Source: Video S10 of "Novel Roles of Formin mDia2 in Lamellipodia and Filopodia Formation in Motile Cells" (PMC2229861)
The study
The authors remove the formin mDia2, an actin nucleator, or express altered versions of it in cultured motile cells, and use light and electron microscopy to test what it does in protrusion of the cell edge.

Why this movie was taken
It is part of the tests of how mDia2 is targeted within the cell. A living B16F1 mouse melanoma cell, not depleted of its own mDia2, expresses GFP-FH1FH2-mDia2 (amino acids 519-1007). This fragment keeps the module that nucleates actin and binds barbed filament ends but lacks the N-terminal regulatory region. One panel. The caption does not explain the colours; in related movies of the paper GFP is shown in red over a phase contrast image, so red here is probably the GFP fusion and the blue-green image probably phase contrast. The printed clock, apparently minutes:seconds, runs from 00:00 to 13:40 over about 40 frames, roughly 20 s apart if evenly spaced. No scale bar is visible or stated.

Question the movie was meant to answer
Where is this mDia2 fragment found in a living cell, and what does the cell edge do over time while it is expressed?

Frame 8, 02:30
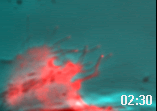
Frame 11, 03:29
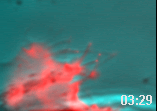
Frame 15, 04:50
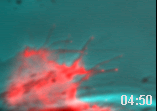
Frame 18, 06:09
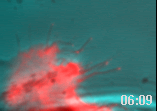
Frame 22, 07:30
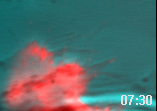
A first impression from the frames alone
A projection seems to change its base: its elbow forms where a neighbour's shaft had crossed it. Frames: at 04:30-05:09 a nearly straight shaft from the flank lobe spans the bay and ends, with GFP signal, on a projection rooted in the central lobe. By 05:30-06:09 the central-lobe taper has withdrawn. The distal segment and its tip spot remain, now bent at an elbow close to the old crossing point and apparently continuous with the process toward the flank lobe. Established: filopodia can adhere to each other and pull on what they touch. Inference: filopodium-filopodium contact may hold the distal segment and let it be pulled sideways when its own base retracts. This explains the elbow more specifically than general cortical tension or distal adhesion.

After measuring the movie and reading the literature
A thin cell spike briefly seems to re-root
In one event in one melanoma cell, where two thin spikes cross, one spike's visible link to its own base fades and its outer part looks attached to the neighbour for about a minute, but the blurry single-plane images cannot show whether the two really touch.

Filopodia are thin spikes filled with bundled actin. In this cell, spikes from two neighbouring lobes cross over a bay. I asked whether one really changes its root. Contact itself could not be tested: there is one plane, no membrane label, and a 39 s gap at the decisive step. The idea that the spike is pulled sideways after its base retracts was tested and not supported.

The event, one clear case in one cell, is visible in phase alone. In frames 12-15 a strong strand links the outer spike to the central lobe (depth 17-29). It weakens at frame 16 and reads 0.7 at frame 18, while a shaft from the flank lobe still reaches the same point. In frames 17-19 the flank shaft and outer segment form one bent line, its elbow close to the earlier crossing. Drift is too small to produce this.

Three details of the first reading need correction. A strand in line with the flank shaft continues past the crossing in frames 11-15. The outer segment turned from 73 to 54 degrees between frames 14 and 15, while its own root was still strong. And the elbow is short-lived: from frame 20 the flank shaft is straight again and the outer segment lengthens and fades separately.

I narrowly favour brief contact (45%). A GFP spot, possibly a flank filopodium's tip, stays with the crossing in frames 14-18. Video S3 has one pair of filopodia that meet and stay joined as a Y, although both keep their roots. Against this, a phase halo fills the bay, placebo paths reach 6.6, the lobe path reads 3.5-4.2 again in frames 19 and 21-23, and the spot's brightness is not always above simple overlap. A hidden root with mere overlap is nearly as likely (40%); the growth from 18-20 to 37 px after the apparent loss of the root fits it best.

Elbows are not specific to crossings. One in frames 6-8 has no visible neighbour at its bend, S3 has others, and bending of filopodia is well described. Some crossings here give no elbow. None of five other movies opened shows a clear base exchange.

In what I opened, the paper uses this movie for weak targeting of the fragment. It reports lateral fusion of filopodia and curvy filopodia, but not a change of base; Fig 2 and Fig S6 were not opened. Collision and zipping of actin bundles is known. Root transfer remains unproven. Optical sections at 1-2 s would decide.

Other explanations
1. Overlap in projection with a hidden thin proximal strand (about 40%). For: wide-field single plane; phase halo over the bay; placebo depth up to 6.6 at frame 20; lobe readings of 3.5-4.2 at frames 19 and 21-23; a strand in line with the flank shaft passing straight through; lines separating from frame 20; outward lengthening at frames 20-23, easiest for a filopodium on its own root. Against: lobe path at 0.7 at frame 18 although a projection is detected at frame 24; spot moves with the crossing.

2. Tension, buckling or distal adhesion with no neighbour needed (about 10%). For: an elbow at about (96,74) in frames 6-8 has no visible neighbour at its bend; S3 has several such elbows; PMC8960877 describes bending and buckling. Against: the outer segment was on a straight root in frames 12-15.

3. A flank filopodium regrowing in a new direction, as in the PMC5651867 abstract (under 4%). Against: the outer segment predates the elbow.

4. Drift, colour misregistration or repeated frames (about 1%): elbow present in phase alone, shifts at most 0.65 px.

A possible second case (tip near (116-119,68), frames 14-18) lies too close to other lines to assign roots.

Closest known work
Nearest opened: PMC2229861 (source, passages and Fig S5): lateral movement and whole fusion of neighbouring filopodia in B16F1. Same: filopodia of one cell joining. Differs: side by side at the edge, no loss of one base. Left as new, if real: one outer segment outlasting its visible root at a crossing; one event only.

PMC7296148 (passages opened): actin bundles drift, collide, zip from the tips and fuse; cites Svitkina 2003 and Oldenbourg 2000. Same: contact between bundles of one cell. Differs: short bundles in lamellipodia, no tip-to-shaft elbow.

PMC5478281 (passages opened): axon shafts zipper and unzipper by adhesion against tension. Same: mechanics of touching shafts. Differs: axons, not filopodia.

PMC8960877 (passages opened): filopodia bend, buckle and coil. Same: bends. Differs: no neighbouring filopodium.

PMC5651867 (abstract opening only): repeated extension with change of direction. Differs: single filopodium.

PMC10047565 (passages opened): filopodia in capping-protein-deficient B16-F1 cells; nothing on base exchange in the passages read.

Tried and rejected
Drift and duplicated frames: rejected. Sideways pull after base loss: came out against, the swing came first. Tracing both roots with placebo paths: lobe loss supported at frame 18 only; placebo reaches 6.6 at frame 20. Excess GFP at the crossing as proof of contact: not decisive, since frame 23 also exceeds the sum (48 vs 20) and frames 15 and 17 hardly or do not. Elbows only at crossings: rejected; an elbow at frames 6-8 has no visible neighbour there, and crossings at frames 11-13 and 24-26 have no elbow. These are by-eye examples, not a chance-corrected count. Base exchange in S3: not found.

